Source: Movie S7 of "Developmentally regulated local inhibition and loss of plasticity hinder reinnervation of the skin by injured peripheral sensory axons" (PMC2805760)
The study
The authors cut peripheral axon branches of trigeminal sensory neurons in the head skin of live zebrafish with a femtosecond laser, and image the axons at different developmental stages.

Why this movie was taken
It belongs to a set (Movies S7-S10) testing whether neighbouring axons affect regrowth. Wild-type cells were transplanted either into wild-type hosts (control) or into neurogenin-1 morphants, which lack somatosensory neurons, leaving an isolated neuron. Axons were cut at 30 or 78 hours post-fertilization. This is most likely the control at 30 hours; the isolated neuron at 30 hours cannot be excluded. The fluorescent reporter (GFP in trigeminal neurons) appears white on black. Confocal time-lapse, single panel; the yellow arrow presumably marks the cut site. Imaging in the study lasted about 12 h; no clock, frame interval or scale bar is shown.

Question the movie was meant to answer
After the cut, what do the severed and remaining branches do, and where does any new growth go relative to the area the arbor occupied before?

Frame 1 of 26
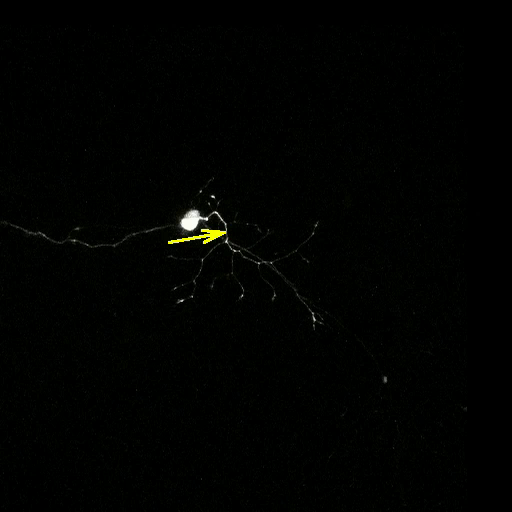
A GFP-labelled trigeminal sensory neuron is filling out its territory in the larval head skin. From its bright, rounded soma, one long, sparsely branched process runs away from the arbor, probably the central axon, which in these cells carries touch and noxious signals to the hindbrain. The peripheral axon leaves the opposite side, bends, and divides into the branches that innervate the skin. Its free endings normally lie among epidermal cells, and other work shows that neighbouring arbors repel one another. A dimmer cell body seems to lie against the bright soma, so a second, weakly labelled neuron may be present and could own some of the faint processes.

The arrow marks the peripheral trunk just before its main branch point. A cut there would sever most of the arbor from its source of new protein and organelles, while sparing the central axon and a few short side branches near the cell body. A faint, straight process also starts near the soma and runs alongside and beyond the main branch to a distant bright spot, apparently without passing through the marked site.

The trunk still looks continuous and the distal branches are unfragmented, so the neuron is probably not yet cut. Several branches end in swollen or splayed tips, probably growth cones, consistent with an arbor still growing.

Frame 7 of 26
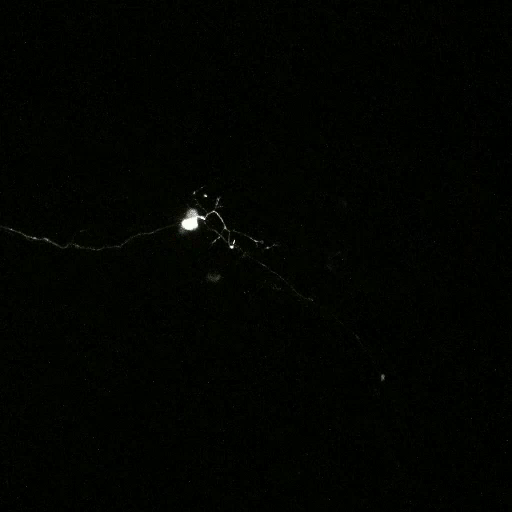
The severed arbor has degenerated, and the neuron is already growing again from its living side. Nearly all the branches beyond the cut have disappeared, as expected in Wallerian degeneration. The fragmentation itself is not recorded, because the first image is simply held until this point, so the elapsed time is unknown. In larval zebrafish skin, keratinocytes are known to engulf most such debris (PMC10110399); the faint diffuse patch in the vacated skin may be debris or a cell that took some up.

The stump survives and now carries slender branches on both sides, with a further one ending in a bright swelling near the old branch point, perhaps a growth cone or residual bulb. These enter the near edge of the former territory, though the branch away from the soma could be a spared one that has shifted and grown.

The faint, straight process that bypasses the cut still runs far across the old territory. It is either a branch of this neuron that escaped the cut or a neurite of the dimmer cell beside the soma. The soma and central axon remain intact.

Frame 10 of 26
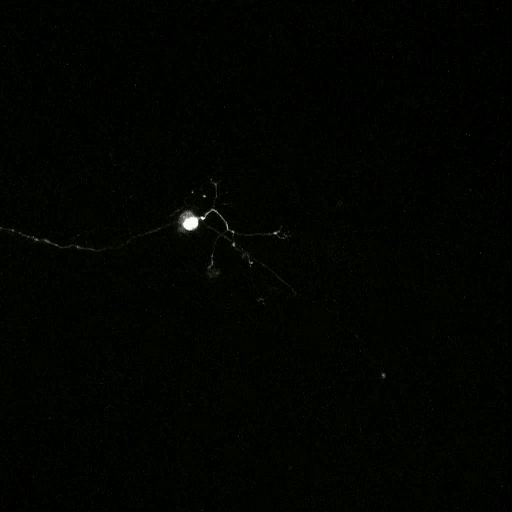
The neuron is rebuilding its arbor from several living branches at once. The stump's downward branch has turned and lengthened steadily into the near part of the vacated territory, reaching the diffuse patch. The outward branch has straightened and advanced more modestly, ending in a splayed growth cone, while the branch beside the soma climbs away from most of the old arbor. Growth cones probably advance by actin-driven exploration, with microtubules consolidating the shaft behind them. So regrowth is not simply retracing the old paths.

Remodelling also removes material: the bulb near the old branch point has shrunk, perhaps as its contents moved into growth. A short hooked process now extends beyond it, though it could instead arise from the nearby bypassing process.

A small faint body travels across the vacated skin in successive frames, while the large diffuse patch barely moves. It could be a cell or remnant carrying GFP debris, or the tip of a process too faint to see.

The bypassing process has faded distally, leaving a gap before its far bright spot. It may be retracting or degenerating, or dimming or leaving focus.

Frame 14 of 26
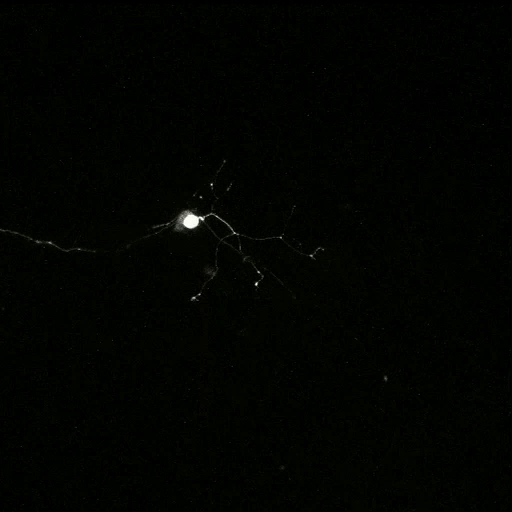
The neuron is now adding branch points as well as length, the step that turns regrowing axons back into an arbor. The outward branch's splayed growth cone has split in two: one daughter bent sharply aside, toward the edge of the old territory, and thinned as it lengthened, while the other advanced farther and keeps a bright, hooked growth cone. Splitting probably occurs when microtubules stabilise two parts of one growth cone. The branch beside the soma has also forked, away from most of the old territory; the highest tip there may instead belong to a separate thin process crossing it.

The downward branch has grown past the diffuse patch, which therefore did not block it. The hooked process advances more slowly, its tip repeatedly changing shape and direction, and the bulb behind it has slimmed into a shaft, favouring an origin from the stump. A new short process has grown out beside the central axon. The small faint body keeps moving across the vacated skin and fades.

The bypassing process can still be followed through its nearer half without shortening, but its far part stays almost invisible. The distant old territory is still unfilled, although new growth is spreading through its near part.

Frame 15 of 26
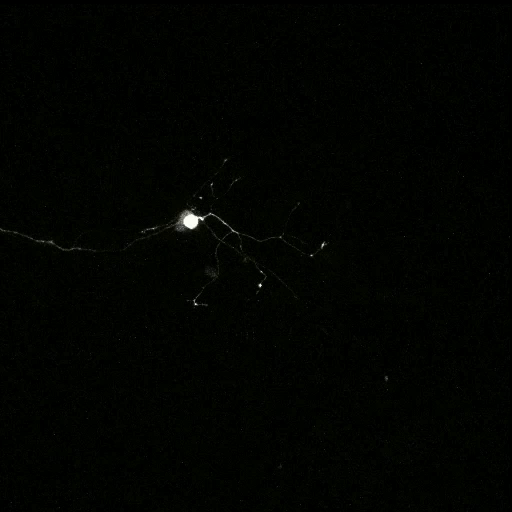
The neuron's growth cones are choosing new directions, and one has begun to divide. The downward branch, past the diffuse patch, has replaced its compact tip with two thin, opposed processes after only a short advance, probably filopodia or nascent branches sampling the skin. One may yet be withdrawn, so this is not a settled branch point. In the outward branch, the bulk of the growth cone has moved from the bend into the side process, which suggests that the exploratory hook has become the leading path. Its sideways daughter lengthens slightly, and the hooked process puts a fine extension beyond its bright swelling.

The nearer half of the bypassing process is again a continuous line into the old territory. The central axon also shows more clearly near the soma, so focus or signal level probably explains the earlier fading better than degeneration.

Beside the soma, the highest tip now clearly sits on a separate thin process that crosses the fork. The process beside the central axon has also lengthened.

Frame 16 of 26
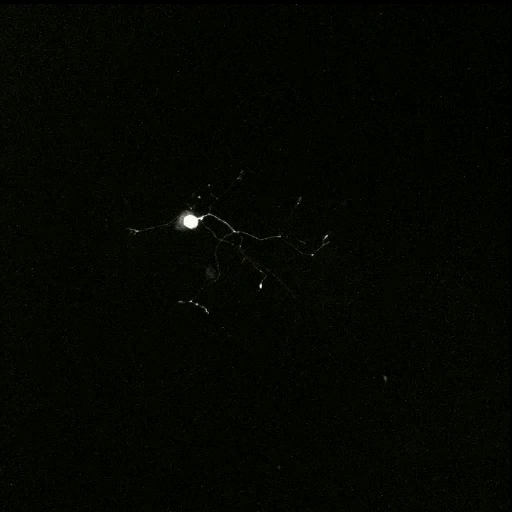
The downward branch is turning its tentative split into a real fork. Both opposed processes have persisted and lengthened into beaded branches along the near part of the vacated skin, so they now look like nascent branches rather than filopodia, each probably supported by microtubules and supplied by transport through the thin shaft. On the opposite side of the soma, the short process beside the central axon has extended and opened a splayed growth cone, growing away from the old arbor. If it belongs to the cut neuron, new growth is not confined to the denervated skin; but its shaft runs to the side of the soma where the dimmer cell body lies, so it may be that cell's axon. The outward branch's leading growth cone advances only slightly.

The long central axon is no longer visible, but this is probably not degeneration. It vanished along its whole length in one step, leaving no beads or fragments, while the highest thin process above the soma disappeared too. A change in the imaged depth fits better, though loss of the axon cannot be strictly excluded here.

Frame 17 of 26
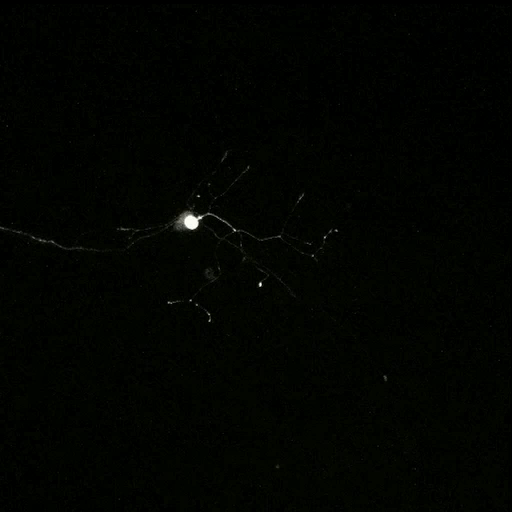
The central axon is intact, so the cut appears to have cost the neuron only peripheral branches. The axon reappears whole and smooth along its earlier path, together with the highest thin process above the soma. An axon could not regrow that far in one step, so a shift in imaged depth explains their absence in the last frame, and the soma presumably keeps its link to the hindbrain.

Growth continues at several tips at once. Beside the central axon, the splayed growth cone has divided: its front has narrowed and advanced, while a short side arm is left just behind it. Splaying there therefore led to a branch, not to a choice of one direction. Both daughters of the downward branch are longer, supporting a stable fork. The outward branch's leading tip has moved on while its bulk thinned, probably as material was drawn into new shaft, and a short sprout now points from its bend.

Beside the soma, the branch from the trunk does appear to fork, with one short arm, while the highest process runs separately. The distant old territory remains largely unfilled.

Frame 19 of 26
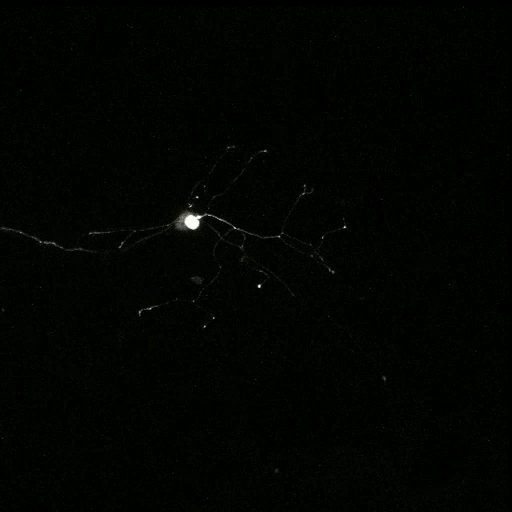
Growth is uneven, with some tips advancing while others stall or fork, so each growth cone seems to respond to local conditions. At the downward branch's fork, one daughter runs on steadily and has now passed the side of the old arbor, while its sister turns and gains little. The process beside the central axon lengthens quickly alongside it, and its side arm now ends in a bright tip.

The sprout at the outward branch's bend has grown into a new daughter, which extends steadily toward the vacated skin while the former leading tip also advances. Its sideways daughter splits into two short processes. In contrast, the hooked process stalls with a compact, round tip, and the bypassing process gains nothing, so the distant territory stays unfilled.

Above the soma, the trunk branch elongates clearly, while its short arm has faded to a bead that stays in place, more likely from thinning or loss of focus than pruning. The diffuse patch has moved off the downward shaft and changed shape, favouring a motile cell, perhaps a phagocyte, over fixed debris.

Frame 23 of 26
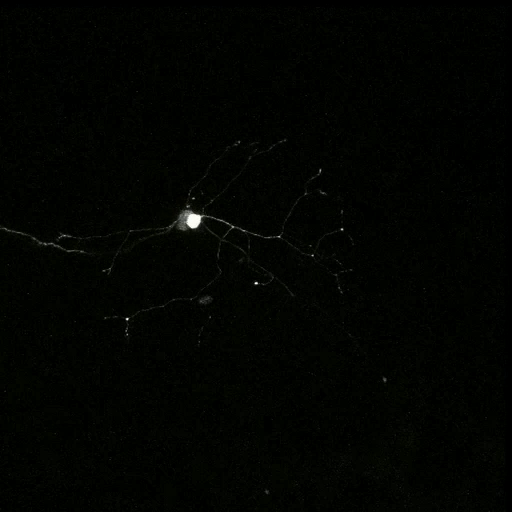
The neuron is multiplying its endings, mainly by splitting growth cones rather than sprouting along shafts. The long daughter of the downward branch slows, broadens its tip, then resolves into two beaded processes from a bright node, where growth material may be collecting. The outward branch's leading tip does the same: it stops at a bright node and sends out two opposed processes. The sideways daughter's two processes lengthen into distinct arms, and the daughter heading toward the vacated skin now divides too. The process beside the central axon keeps advancing and splays, as does its side arm. The trunk branch above the soma resumes after its tip widened, apparently leaving a short new arm behind.

The other daughter of the downward fork creeps farther, but its link to the fork has faded, from thinning, focus or early breakdown. The hooked process has curled back around its swollen tip without gaining ground.

The diffuse patch moved abruptly onto the downward branch's fork and then beyond it, supporting a motile cell; the main shaft remains continuous. The distant old territory stays largely empty, and the newest forks of the downward and outward branches lie at or beyond its sides.

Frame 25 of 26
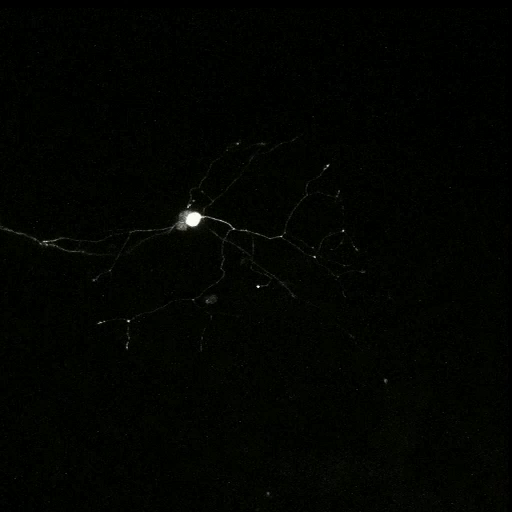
The new endings keep extending, and several now come within reach of neighbouring processes. Beside the central axon, the splayed growth cone advances until it meets that axon in the projected image and can no longer be told apart. It may be joining the axon or crossing at another depth. Its side arm also lengthens, with a narrower tip.

On the outward branch, one arm of the sideways daughter runs almost up to a process growing out from the leading tip's bright node, then turns its tip away, leaving a gap. Sister branches of one neuron may repel each other on near contact, though chance turning could look the same.

Both arms beyond the downward branch's bright node extend, supporting a true branch point. The daughter heading into vacated skin also lengthens, while the hooked process stays stalled. The faintly connected daughter persists, making breakdown less likely.

Above the soma, the trunk branch's short arm again shows a shaft and meets the highest process, then stands clear of it beside a bend in that process. The highest process emerges beside the dim cell body, possibly a second, weakly labelled neuron, so its origin is uncertain.

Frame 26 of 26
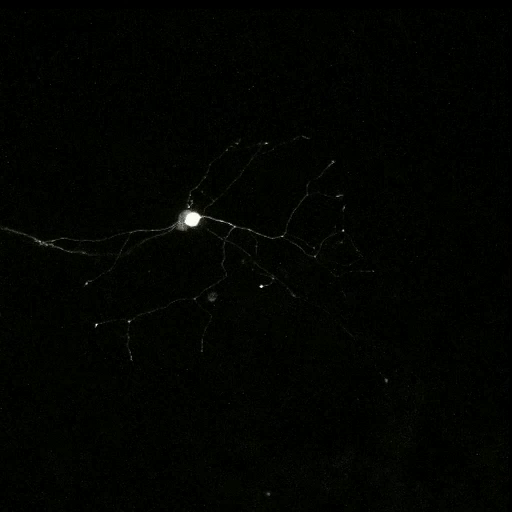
The movie ends with the new arbor still extending, mostly near the soma and stump and beyond the old arbor's sides. Beyond the downward branch's bright node, one arm lengthens clearly while its partner gains little and gathers into a compact, turned tip. The side arm near the central axon, the trunk branch above the soma and the daughter heading into vacated skin also advance, while the hooked process remains stalled. The two outward arms that came close still keep a gap, their tips now pointing outward.

The faintly linked daughter is now continuous with its fork, arguing against breakdown. The bypassing process can be followed faintly to its distant bright spot, so it survives beyond the cut, either as a spared branch or as a neurite of the dim cell beside the soma. The distant old territory therefore holds this process but little new growth.

The process that met the central axon still runs into it, perhaps fasciculating. Both converge beside the dim cell body, so one may belong to that cell. The highest process has straightened, easing its bend. With neighbours mostly unlabelled, this movie alone cannot show whether they limited regrowth.

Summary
The neuron lost most of its peripheral arbor and built a new one from living branches. It normally innervates skin through branching peripheral axons and sends a central axon to the hindbrain. In frame 1 the arbor looks continuous; this image is held through frame 6. By frame 7 the severed branches have largely disappeared, presumably by Wallerian degeneration and clearance, and the stump is already growing. How long that took is not recorded. At the 30 min interval this group used in related work (PMC3101194), frames 7–26 would span about 9.5 h.

By frame 14 growth cones split or turn, and the downward branch forks by frame 16. From frames 19 to 23 branching multiplies: both the downward branch and the outward leading tip stop at bright nodes and divide. Other processes extend above the soma and beside the central axon, some perhaps from a dim cell body touching the bright soma. The hooked process stalls from frame 19. At frame 26 several tips are still advancing. The central axon survives, as does a thin process bypassing the cut.

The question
The severed branches disappear by frame 7, while the stump regrows vigorously. The thin process crossing the old territory gains little, and it may be a spared branch or another cell's neurite. Frames 14–26 show regrowth crossing the near part of the vacated skin without retracing the old arbor. The downward branch passes the old arbor's side by frame 19, and by frame 26 the outward daughters extend beyond the other side. The central and distant old territory stays sparsely filled.

The movie answers the descriptive question fairly clearly, but its mechanism only partly. The fragmentation is not shown, some origins are uncertain, and neighbours are mostly unlabelled, so their influence needs the companion movies.

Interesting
1. The bypassing process stays nearly static while the stump rebuilds (frames 7–26). Injury may activate growth locally, this branch may already be mature, or it may belong to the dim cell. Its survival is fairly clear, its ownership is not. Photoconverting the bright soma would settle ownership; cutting different branches while imaging microtubule dynamics could test the rest.

2. The diffuse body stays beside the downward branch to frame 18, moves off it, then jumps onto its fork at frame 22 and beyond, while the main shaft stays continuous. A smaller body crosses the vacated skin in frames 8–12. The large body may be a phagocyte that took up GFP-labelled debris, although larval keratinocytes are reported to engulf most cutaneous axon debris (PMC10110399). The movement is clear, the identity a guess. Macrophage and epidermal reporters could identify these bodies.

3. A new process meets the central axon by frame 25 and stays there, while two outward sister arms approach by frame 24, then turn and keep a gap. The first may escape repulsion, cross at another depth, or be the dim cell's own central axon following the older one. Confidence is low. Photoconverting one soma and examining the full image stack would settle origin and contact.

